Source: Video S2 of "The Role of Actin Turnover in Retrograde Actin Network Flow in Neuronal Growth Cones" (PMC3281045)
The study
The authors use live fluorescent speckle microscopy of cultured Aplysia californica bag cell neurons, with drugs that alter actin or myosin II, to ask how actin filament turnover relates to actin network dynamics in the growth cone.

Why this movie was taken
It is an example of their region tracking analysis. The neuron was injected with Alexa-568 actin (grey; speckles report labelled actin) and filmed by spinning disk confocal. Left panel: vehicle. Right panel: 500 nM jasplakinolide, which binds and stabilizes actin filaments, starting 25 s after addition; probably the same growth cone. The red outline is not a cell structure: a user draws a polygon, and software then displaces and deforms it in each frame using locally averaged speckle motion. Its area and the summed actin intensity inside are measured. Growth cone domains are not labelled. Frames every 5 s, for 5 min (left) and 8 min 20 s (right), so the left recording is shorter; how it is shown after it ends is not stated. No printed clock. Scale bar 5 µm.

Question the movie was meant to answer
How do the position, shape, area and actin signal of a tracked region change over time in vehicle and in jasplakinolide?

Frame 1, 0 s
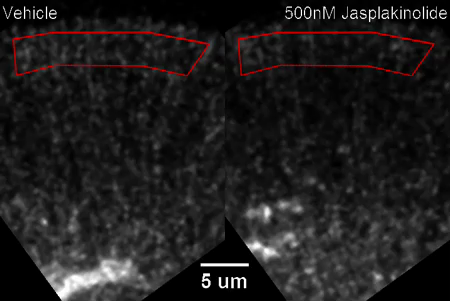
The growth cone advances and steers on a treadmill of actin. Filaments assemble at the leading edge, at the top of each panel, and the network is carried rearward toward the neurite by the push of polymerization at the edge and the pull of myosin II further back. In other work on these neurons, filaments are lost along the way and the rest is compacted and dismantled in the transition zone, returning monomer for new growth. Jasplakinolide should block that loss and could starve the edge of monomer, so the movie asks what happens to one patch of network as it travels.

A single frame cannot show flow, but the network is intact in both panels: speckles, each a small cluster of labelled subunits, fill the broad lamella up to its edge, with faint radial streaks that are probably filopodial bundles. In vehicle, dense actin forms a band about 25 µm behind the edge, probably transition-zone arcs. Twenty-five seconds into drug, dense actin instead sits in separate patches, some closer to the edge; this could be early drug action or ordinary remodelling between recordings. Matching polygons start just behind the edge, marking recently assembled network if flow is normal.

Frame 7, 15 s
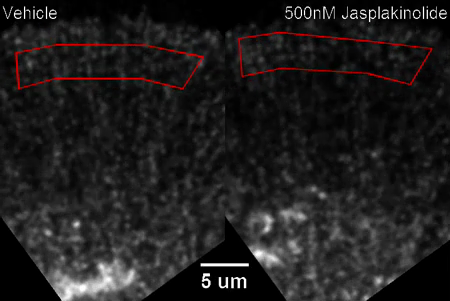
The vehicle network treadmills. Over 15 s the tracked patch moves about 1.3 µm rearward, near 5 µm/min at a steady pace, while the leading edge holds its place. Speckled network now fills the gap between edge and patch, so assembly at the edge is keeping up with flow. The patch keeps its depth but narrows by about 4% side to side, suggesting that flow lines converge toward the neurite. Its summed actin signal is already about a tenth lower, an early hint that filaments are lost as network leaves the edge.

Forty seconds into jasplakinolide, the network still flows rearward all along the front, but more slowly than in vehicle. Speckles travel about 1 µm (roughly 4 µm/min), even at the end where the outline has hardly moved. There the outline lags behind the network it should follow, so its tilt and slight deepening do not report a stall or a stretch. Further back, the dense patches and a nearby bright speckle also shift rearward by nearly 1 µm. A weaker push as monomer runs short, an altered myosin pull, or both could slow the sheet this early. The edge shows no clear retraction yet.

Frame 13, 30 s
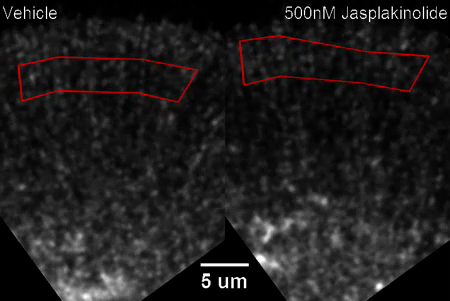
The vehicle treadmill keeps its pace: the network carries the patch another 1.3–1.5 µm rearward, at 5–6 µm/min, while assembly keeps refilling the widening zone behind a stationary edge. A bright speckle cluster stays in place inside the outline, so the outline is following real network. The patch narrows by another 4–5% at unchanged depth, supporting converging flow, and its summed actin signal is now about a quarter below the start. The dense band behind also slides back toward the neurite, as transition-zone arcs would.

Fifty-five seconds into jasplakinolide, the network still moves as an even sheet at about 4 µm/min, with speckles at both ends of the patch travelling about 1 µm in 15 s. The outline still fails to follow it at one end, where its front side moves only about 0.3 µm and its rear 0.8 µm. The 13% deepening there therefore comes from the tracking, which lets newer network into the patch, and does not show filaments being pulled apart. Denser actin further back retreats by nearly 1 µm, and a ring-like patch opens into a fork. The edge has not clearly retracted, so assembly probably continues, perhaps more slowly.

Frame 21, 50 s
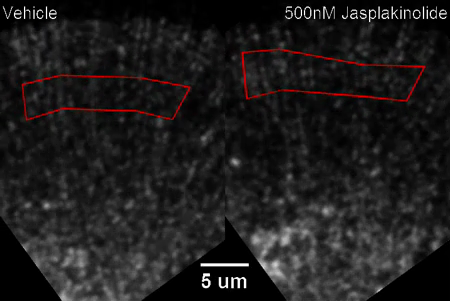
Vehicle flow remains steady and nearly uniform. The network carries the patch about 1.9 µm rearward in 20 s (5–6 µm/min), and a bright speckle roughly 10 µm behind it moves the same distance, which explains why the patch keeps its depth while narrowing another 6%. Assembly refills the zone behind a stationary edge. The bright cluster inside the patch fades as it travels, and the whole patch now holds about a third less summed actin signal than at the start. Filament loss is the likely main cause: in other lamellipodia a third of newly assembled filaments last under 10 s [PMC2654150]. Bleaching could add to it.

By 75 s in jasplakinolide, the outline follows its network again, moving 1.0–1.35 µm on both sides (3–4 µm/min), slower than vehicle. Here the enclosed network does not dim; its signal per area is slightly above the start, as expected if stabilization blocks loss. In other cells this drug keeps cofilin and AIP1 off filaments [PMC2654150]. Right behind the edge, however, actin is about a quarter dimmer than at the start, against almost no change in vehicle, so assembly continues but is weakening. The fork of dense actin breaks up as its surroundings move back, so stabilized filaments can still be rearranged, perhaps by myosin.

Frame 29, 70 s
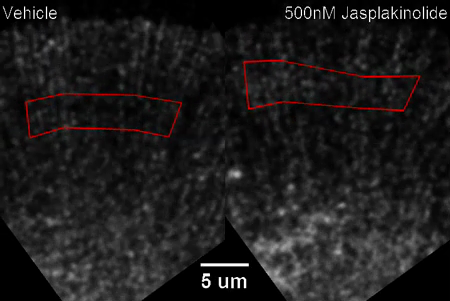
The vehicle treadmill holds its pace, moving the patch another 1.6–1.9 µm rearward (5–6 µm/min) while assembly refills the zone behind a stationary edge. A bright speckle far behind moves about as far, then dims, perhaps as its filaments disassemble, though bleaching or focus could also dim it. The patch narrows by another 5–7% and deepens slightly in its middle, so converging network is beginning to pile up a little rather than only squeezing sideways. Its signal per area has stopped falling, so the early loss of filaments is levelling off.

By 95 s in jasplakinolide, flow is even but has slowed: both sides of the patch move 0.95–1.25 µm (3–4 µm/min), matching the bright speckle about 10 µm behind. Vehicle network at a similar distance from the edge moved near 5 µm/min, so position alone does not explain the slowing. Probably the whole linked network is driven less, by weaker edge push, altered myosin pull, or both. A weaker push fits the edge, where newly added network is now over a third dimmer than at the start, a change vehicle does not show. Narrowing of 3–4% keeps similar proportion to distance travelled, so flow still converges along much the same paths.

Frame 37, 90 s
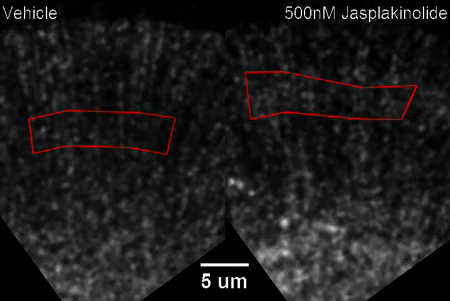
The vehicle treadmill still runs at 5–6 µm/min, carrying the patch another 1.6–1.9 µm while assembly refills the zone behind a stationary edge. A speckle just behind the outline keeps pace with it, confirming real transport. The patch narrows by 4–6% but deepens by about 5% in part of the middle and at one end, so its area falls only slightly: converging network is mostly reshaped, with modest compaction.

By 115 s in jasplakinolide, the whole patch moves together at about 3 µm/min (0.9–1.1 µm), narrowing by 2–3% at nearly constant depth. A bright spot in the dense actin behind also retreats about 1 µm, supporting a coherent slowing of the network over that distance. Actin right behind the edge is now about 40% dimmer than at the start, so a thinner sheet is being laid down behind the denser network made earlier. Near the bright spot, a short bar of actin, roughly parallel to the edge, becomes distinct and persists, while the bright aggregate to one side elongates and splits into a chain. Actin may be gathering there, by myosin pull or by local assembly, though focus could contribute to the bar's appearance.

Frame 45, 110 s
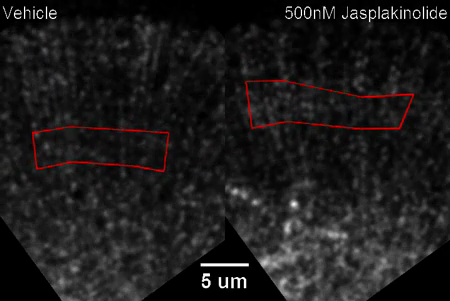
Vehicle actin keeps treadmilling at about 5 µm/min: the patch travels 1.4–1.9 µm while speckled network fills in behind a stationary edge. It narrows by 5–7% and deepens by a few per cent, so convergence still mostly reshapes the network, with slight compaction.

By 135 s in jasplakinolide, the patch moves as a unit at about 3 µm/min (0.85–1.0 µm), narrowing by 2–3% at constant depth. Further back, the short bar retreats only about 0.6 µm, and the bright spot beside it about 0.5 µm before becoming an irregular cluster. Network toward the neurite has flowed at about 2 µm/min or less since early in drug, and vehicle shows the same drop at a similar depth, so this is a standing slow zone rather than a new stall. Network arriving faster than it leaves would pile up there.

A second compact bright spot appears about 2 µm ahead of the cluster within roughly 10 s, too fast for transport from the edge at this speed. Filaments may assemble locally or be drawn together; in a blebbistatin recording from this study similar clumps appear within 15–30 s, so myosin activity need not be required. A focus change is also possible.

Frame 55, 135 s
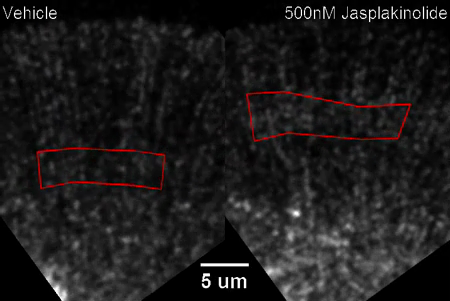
The vehicle network is now being condensed as well as transported. It carries the patch 1.9–2.2 µm rearward, still about 5 µm/min, and the gap to the stationary edge stays filled with new network. The patch narrows by 6–7%, but now one end also shallows by about 10% as its rear side lags, so area falls by about 11%, faster than before. Its signal per area rises by about 8%, so the summed signal hardly changes: most of the filaments that survived the early loss are being packed closer rather than dismantled. Dense actin appears far behind, at the margin of the view; it may have entered from outside.

By 160 s in jasplakinolide, the patch moves as a unit at 2.4–3.1 µm/min, narrowing by 2–3% at constant depth. The newly formed spot persists and retreats about 0.9 µm, favouring a real accumulation of actin over a focus change. The actin chain beside it moves about as far as the patch, so the rear lag I described was local. The bar fragments and the irregular cluster disperses, so stabilized actin is still being rearranged.

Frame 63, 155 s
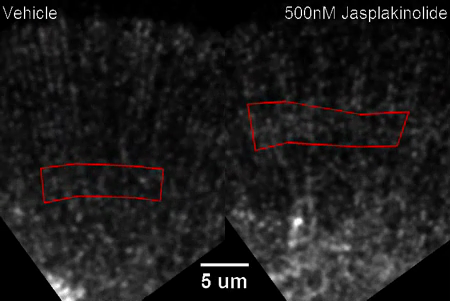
The vehicle patch is now entering slower network, where it is shortened along the direction of flow. Its front side moves 1.5–1.6 µm in 20 s (about 5 µm/min), but its rear side moves only 1.2–1.5 µm (about 4 µm/min). Depth falls by 3–7% along its whole length, while narrowing eases to about 4%. The rear lag I saw at one end has therefore spread, as expected where network runs into the transition zone. Signal per area rises by about 13% as area falls 8%, so the network is compacted with little further net loss, although soluble actin in thicker cytoplasm could contribute. Assembly still fills in behind a stationary edge.

By 180 s in jasplakinolide, the patch moves as a unit at 2.3–3.1 µm/min, barely narrowing, but it has not travelled as far back, so it has not yet tested the slower zone. The bright spot brightens, retreats about 0.8 µm, then gains a tail about 2.5 µm long toward the neurite. A stabilized bundle may be drawn out there by myosin, or actin may be assembling locally. The bar survives as a shorter fragment.

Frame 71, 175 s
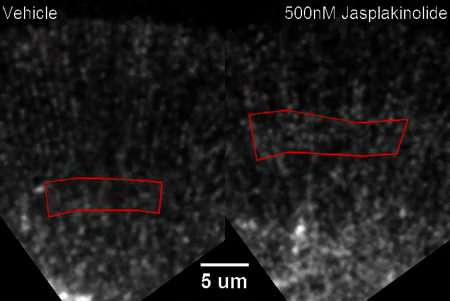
The vehicle network has slowed as a unit. The whole patch now moves 1.2–1.5 µm in 20 s (about 4 µm/min): its front side has dropped almost to its rear side's pace, so depth falls only 1–4% while narrowing continues at about 4%. The shortening along flow has therefore eased, and signal per area keeps rising, by about 12%, as the network is drawn together. Dense actin at the rear of the view still retreats, which argues for gradual slowing rather than collision with a stalled barrier. A compact streak beside the patch brightens as it keeps pace with it. Further back, a spot brightens within about 10 s, then breaks into a fainter chain. Actin can therefore collect into compact spots without jasplakinolide, by local gathering or local assembly, though focus could contribute.

By 200 s in jasplakinolide, the patch still moves at 2.3–3.1 µm/min, narrowing only 1–2% at nearly constant depth. The bright spot retreats about as far (0.9 µm) but dims as its tail fragments, so the stabilized bundle is probably being pulled apart; the bar is no longer distinct.

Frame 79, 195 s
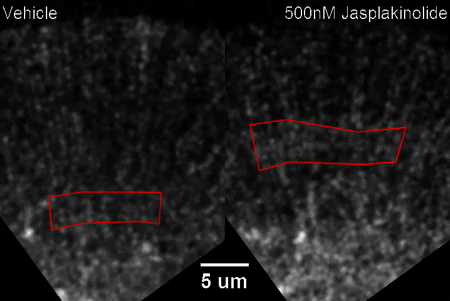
The vehicle patch is slowing unevenly as it goes deeper. In 20 s one end travels 1.4–1.5 µm, but the other only about 1.1 µm (3–3.5 µm/min), so the patch pivots slightly. Its middle shortens by 3–4% along flow and its width falls by 3–4%, so compression continues gently in both directions. Signal per area rises by about 14%, slightly more than the loss of area alone would give, so the network is being packed rather than dismantled; brighter, thicker cytoplasm may add to the signal. Just behind one end, an elongated actin clump condenses into a compact spot and drifts rearward and inward about as far as the patch, supporting converging flow. A second spot brightens behind the slower end within about 10 s, again favouring local gathering or assembly of actin without drug.

By 220 s in jasplakinolide, the patch still moves as a unit (2.5–3.1 µm/min), narrowing about 2% at constant depth. The bright spot behind retreats only 0.7 µm, a slight lag. Ahead of it a radial actin streak becomes clearer, possibly a stabilized bundle being aligned by flow.

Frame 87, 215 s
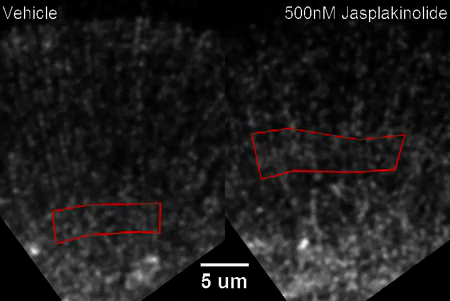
The vehicle patch keeps pivoting as it moves deeper, because flow is faster on one flank. That end travels 1.4–1.5 µm in 20 s (over 4 µm/min) and about 0.5 µm inward, while the other moves 1.0–1.15 µm straight back. Nearly all of the 4–5% narrowing thus comes from the faster flank, and depth falls only about 3%. The compact spot behind that flank retreats about 1.8 µm and also swings inward, so network there is not slowing and is probably being drawn toward the neurite axis. Behind the slower flank, the newer spot breaks up and becomes a broader, bright clump about 3 µm wide. Actin may be gathering where flow is slow, though focus could contribute.

By 240 s in jasplakinolide, the patch still moves as a unit at 2.2–3 µm/min, narrowing 1–2% at nearly constant depth. The bright spot behind keeps pace (about 0.8 µm), so its slight lag was not sustained. The radial streak ahead persists as it travels rearward, supporting a real bundle.

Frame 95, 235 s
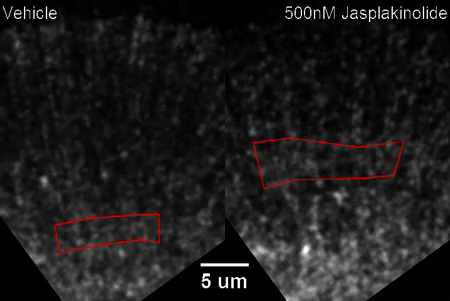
Network in both panels is now being shortened along the direction of flow. In vehicle, the patch's front side moves 1.1–1.4 µm in 20 s, but its rear side only 0.85–1.2 µm (2.5–3.5 µm/min). Depth falls by 6–10% and width by about 4%, the strongest compression along flow so far. Signal per area rises by about 7% while area falls by 11%, so most of the filaments are kept as the network is squeezed, with perhaps a little loss. Behind it, the broad clump and compact spot lose contrast within about 10 s, so neither was lasting accumulation. They may be dispersing, but speckles appearing abruptly ahead of the patch suggest a focus change could contribute.

By 260 s in jasplakinolide, the patch stops moving as a unit: at one end its rear side travels only about 0.6 µm against about 0.9 µm at the other, shortening that end by a slight 3–4%. It has travelled roughly as far as the vehicle patch had when one end first shortened, so the slower zone probably persists in drug. Behind it, an actin streak condenses into a compact spot, perhaps another stabilized bundle being gathered.

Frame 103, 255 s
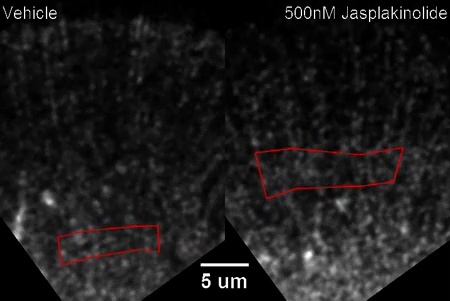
Vehicle network is still slowing and compacting as it moves back. The patch's front side travels about 1.2 µm in 20 s (3.6 µm/min) and its rear side 0.9–1.1 µm, so depth falls about 3% at one end and 9% at the other, with 2–4% narrowing. A bright speckle about 4 µm ahead moves 1.9 µm and swings inward, supporting a real drop in flow speed toward the neurite. It enlarges and briefly looks double, perhaps as filaments gather. On the same flank, an actin streak over 3 µm long brightens within about 10 s, lengthening forward against the flow. Local bundling or a focus change fits better than transport.

By 280 s in jasplakinolide, the slow end's front side has dropped to its rear side's pace (about 0.6 µm), while the other end moves 1.0 µm. The patch therefore pivots at nearly constant depth, as vehicle did after its first shortening, and the faster flank is the same. Spots behind move 0.6–0.7 µm, consistent with slower flow there despite stabilized filaments.

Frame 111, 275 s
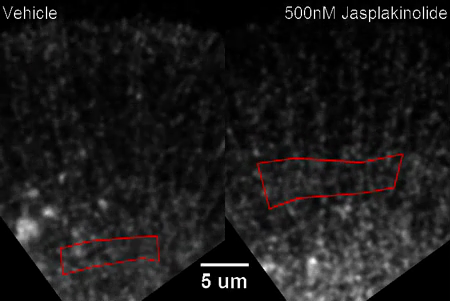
Vehicle network is still being compacted as it slows. The front side moves 1.1–1.2 µm in 20 s and the rear side 0.85–1.0 µm, so the patch shortens by 3–8% while width falls 2–3%, and its signal per area rises by about 8%. Two bright speckles a few micrometres ahead move about 1.4 µm, showing that flow speed really falls toward the neurite. On the faster flank, the long actin streak shortens from its front, then within about 10 s becomes a rounded clump over 2 µm wide at the margin of the view. Myosin may have collapsed the bundle, or new actin may have assembled there; in a blebbistatin recording from this study, bright clumps also form with myosin inhibited. The neighbouring spot stays compact, which argues against a general focus change, though a local one is possible.

By 300 s in jasplakinolide, the patch keeps pivoting at constant depth: the faster end moves about 1.1 µm, the slower 0.65 µm, with 1–2% narrowing. The bright spot behind retreats about 0.7 µm and slightly inward, so stabilized network still flows and converges as a linked sheet, with little compression along flow here.

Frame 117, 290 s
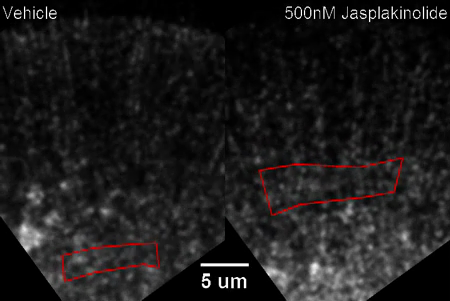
Vehicle network keeps slowing and compacting, but more gently. The patch's front side moves 0.75–0.85 µm in 15 s (about 3 µm/min) and its rear side about 0.65 µm, so depth falls 2–5% and width 2–3%. Speckles a few micrometres ahead move 0.8–0.9 µm, so the fall in flow speed toward the neurite is becoming shallower. On the faster flank, the compact spot loosens into a broader cluster within 10 s while a neighbouring small spot enlarges. These opposite changes favour local actin remodelling over a general focus change. The large clump persists and drifts rearward.

By 315 s in jasplakinolide, the patch pivots further at constant depth: one end moves about 0.7 µm, the other only 0.45 µm (under 2 µm/min), narrowing 1–2%. From matching starts, the vehicle patch now covers less than half the area of the drug patch. It has travelled farther, however, and the early tracking lag enlarged the drug patch by about a tenth, so position and slower flow, as well as stabilized filaments, could explain the rest. Actin per area has nearly doubled since the start in both patches, but only in drug does the summed signal lie above its start, by about 40%.

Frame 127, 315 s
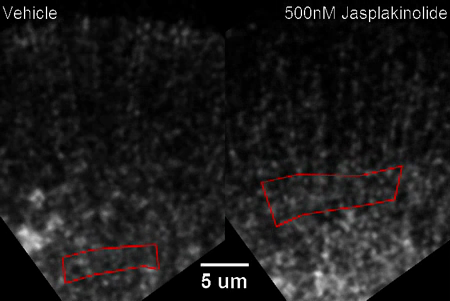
By 340 s in jasplakinolide, stabilized network still flows as a linked sheet. One end of the patch travels 1.2–1.3 µm in 25 s (about 3 µm/min) and the other 0.85–0.9 µm (about 2 µm/min), so it keeps pivoting. It narrows by 2–4%, mostly because the faster flank swings inward, while depth stays almost constant.

A Y-shaped actin clump just behind the patch moves about 1 µm with it, but the bright spot some 6 µm further back retreats only about 0.55 µm, swings inward and dims, leaving a second small spot ahead of it. Flow therefore falls toward the neurite in drug too, and network between the two is probably being compacted. The dimming spot suggests that its bundle is still being rearranged, though focus could contribute.

The vehicle patch's final step is only about 0.2 µm, after which every speckle stays fixed: its recording has ended and the last image is held, so this is not a stall in flow.

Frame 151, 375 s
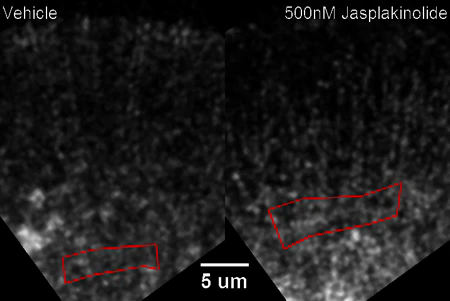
By 400 s in jasplakinolide, stabilized network is slowing and compacting along the flow, so my picture of a pivot at constant depth no longer holds. Over 60 s, the faster end's front side moves about 2.8 µm but its rear side only 2.4 µm; the slower end moves about 1.8 and 1.7 µm. Depth falls by 6–8% on the faster flank and 2–3% elsewhere, gradually, and width by about 4%. Blocking filament loss therefore does not prevent compression toward the neurite. Signal per area inside rises by about a quarter while area falls by only 9%, so filaments are kept and labelled actin is probably also added, by local assembly or simply because the cytoplasm is thicker here.

The Y-shaped clump behind travels about 2 µm with the nearby network and condenses into a compact spot, perhaps through myosin pull. Ahead, radial streaks stand out in sparse, dim actin. The zone right behind the edge has only about a third of its signal at the start, whereas in vehicle it kept about three quarters over 290 s. Bleaching alone therefore cannot explain it, and weak assembly, as monomer shortage would predict, probably does. The vehicle image remains held.

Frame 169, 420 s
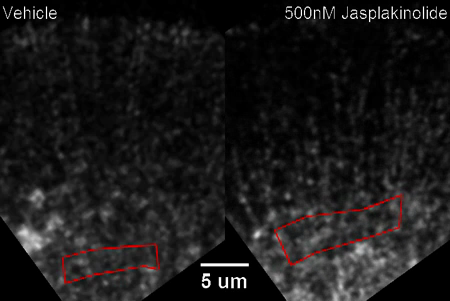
By 445 s in jasplakinolide, compression of the stabilized network is mostly confined to the faster flank. There, the patch's front side moves about 2.2 µm in 45 s (3 µm/min) but its rear only 1.8 µm, shortening that end by about 9%. The other end moves 1.2–1.3 µm (under 2 µm/min) at nearly constant depth, while width falls 2–3%. The patch thus keeps pivoting as faster network runs into slower network. Signal per area rises by a further 11% as area falls 6%, so the network is packed without loss.

Just ahead of the faster end, a beaded radial streak moves back with a brightening spot at its base, probably a bundle being drawn rearward. The compact spot behind the patch retreats about 1.6 µm but loosens into a broader cluster, so its condensation was temporary.

The sparse, dim zone near the edge now reaches further back while dense actin nearer the neurite stays bright. Continued flow with too little assembly would produce this, and bleaching alone fits it less well. In a whole-growth-cone recording from this study, jasplakinolide likewise opens a nearly empty band between a thin rim of puncta and the receding network. The vehicle image remains held.

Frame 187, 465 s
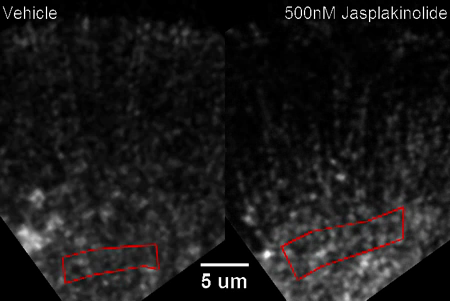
By 490 s in jasplakinolide, stabilized network keeps flowing, but the compression I described on the faster flank has eased because flow arriving there has slowed. In 45 s that end's front side moves about 1.8 µm and its rear about 1.7 µm (2.4 µm/min); the other end moves 1.2–1.3 µm. Depth falls only 2–4% and width 1–3%, yet signal per area rises by about 15%, so labelled actin is probably being added to the patch as well as packed. A speckle just ahead travels nearly 2 µm and a persistent clump inside moves with the outline, confirming real transport.

On the faster flank, the compact spot beside the patch brightens, moving about 2.4 µm rearward and inward, so flow there is faster still. Another spot about 4 µm ahead of the patch brightens over 30 s as it moves about 1 µm, at the network's pace. Gradual brightening during transport favours local gathering or assembly of actin over a focus change.

The sparse zone near the edge persists, with only faint speckles at the margin, so assembly is probably weak rather than absent. The vehicle image remains held.

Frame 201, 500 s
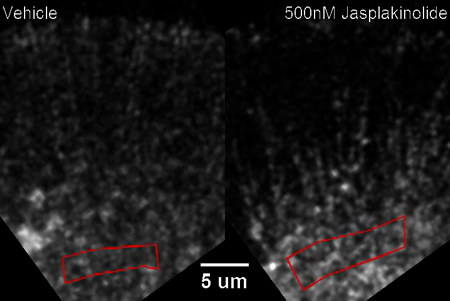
By 500 s (525 s in jasplakinolide), the stabilized network keeps converging slowly on the neurite with little further compression. In 35 s the faster end of the patch moves about 1.3 µm (2.2–2.3 µm/min) and the other 0.9–1.0 µm (about 1.6 µm/min), while depth falls only 1–4% and width about 2%. The bright spot beside the patch moves 1.4 µm, and a pair of spots ahead moves 1.1–1.3 µm.

Nearer the edge, actin thins into a fan of beaded radial streaks. A spot brightens within about 10 s at the base of one and persists, perhaps a bundle being gathered. The dim zone ahead of the fan keeps widening as network leaves, consistent with continued flow and weak assembly.

The faster flank's front corner has now reached almost the same place as in the held vehicle image, yet the drug patch is about 40% deeper there and covers nearly 70% more area overall. Much of the extra depth on that flank dates from the first minute, when the outline lagged behind the network, so it should not be read as resistance to compression. The narrowing is less affected, and the drug patch also holds about 40% more signal per area, so slower convergence and retained or added filaments probably contribute.

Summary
The growth cone moves actin on a treadmill: filaments assemble at the edge, travel rearward and are thinned, then compacted toward the neurite. In vehicle, network carried the patch back at 5–6 µm/min while assembly kept refilling the zone behind a stationary edge. The patch lost about 40% of its summed actin signal in the first 70 s, then kept the rest. Converging flow mainly narrowed it until about 135 s; from then on it also shortened along the flow as it entered slower network, and by 290 s it moved at about 3 µm/min.

In jasplakinolide, network flowed evenly but slower from the start, about 4 µm/min in the first minute, near 3 µm/min by 115 s in drug and 2–3 µm/min later. The outline lagged behind it at one end for the first 30 s, a tracking error. The early loss of signal did not occur; the patch brightened steadily. Actin behind the edge, however, was already a quarter dimmer by 75 s in drug and fell to about a third, leaving radial streaks. Slight shortening began near 260 s in drug and was clear at 400–445 s, so stabilization weakened compaction without abolishing it. After 300 s the vehicle image is held.

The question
Largely answered for this one pair. In vehicle the patch travels about 21 µm by 290 s, against about 13 µm in drug. Area falls from 66 to 24 µm² in vehicle (36% of start); in drug to about 50 µm² (76%) at 290 s and 39 µm² (59%) at 500 s, after about 20 µm of travel. The early tracking lag inflates the drug area by roughly a tenth, so the difference is smaller than the outline suggests, but it remains.

Displayed actin signal per area first falls in vehicle (to about 75% of start), then rises to about 1.8 times; the summed signal drops to about 60% by 70 s and stays at 60–70%. In drug, signal per area rises about 3.3-fold and the summed signal doubles by 500 s, so filaments are retained and labelled actin is probably added. Thicker, brighter cytoplasm toward the neurite, bleaching and unknown display scaling limit exact values.

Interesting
1. The sheet empties from behind the edge in drug, starting within the first 75 s, while network further back brightens. Assembly may be starved of monomer as stabilized filaments lock it up, and bundles outlast the meshwork. Vehicle loses only about a quarter of its edge signal in 290 s, and a whole-growth-cone recording from the study shows the same emptying, so I am confident of the effect, moderately so of the cause. Labelling barbed ends, measuring monomer and imaging filopodial markers would test it.

2. The same flank flows faster in both panels, so both patches pivot, and the drug patch narrows less for the distance travelled (64% of starting width, against 48% in vehicle). Flow direction may reflect lasting asymmetry in myosin pull or adhesion, with a stiffer network resisting convergence. I am confident of the pivot, less so of the cause. Traction and myosin maps with repeated growth cones would test it.

3. Actin collects into compact spots that later loosen, with or without drug. Similar clumps appear within 15–30 s in a blebbistatin recording from the study, so myosin activity need not be required, and local assembly is at least as plausible as contraction. Some spots here may be focus changes. Imaging actin, myosin II and assembly factors in z-stacks, with and without blebbistatin or Arp2/3 inhibition, would decide.

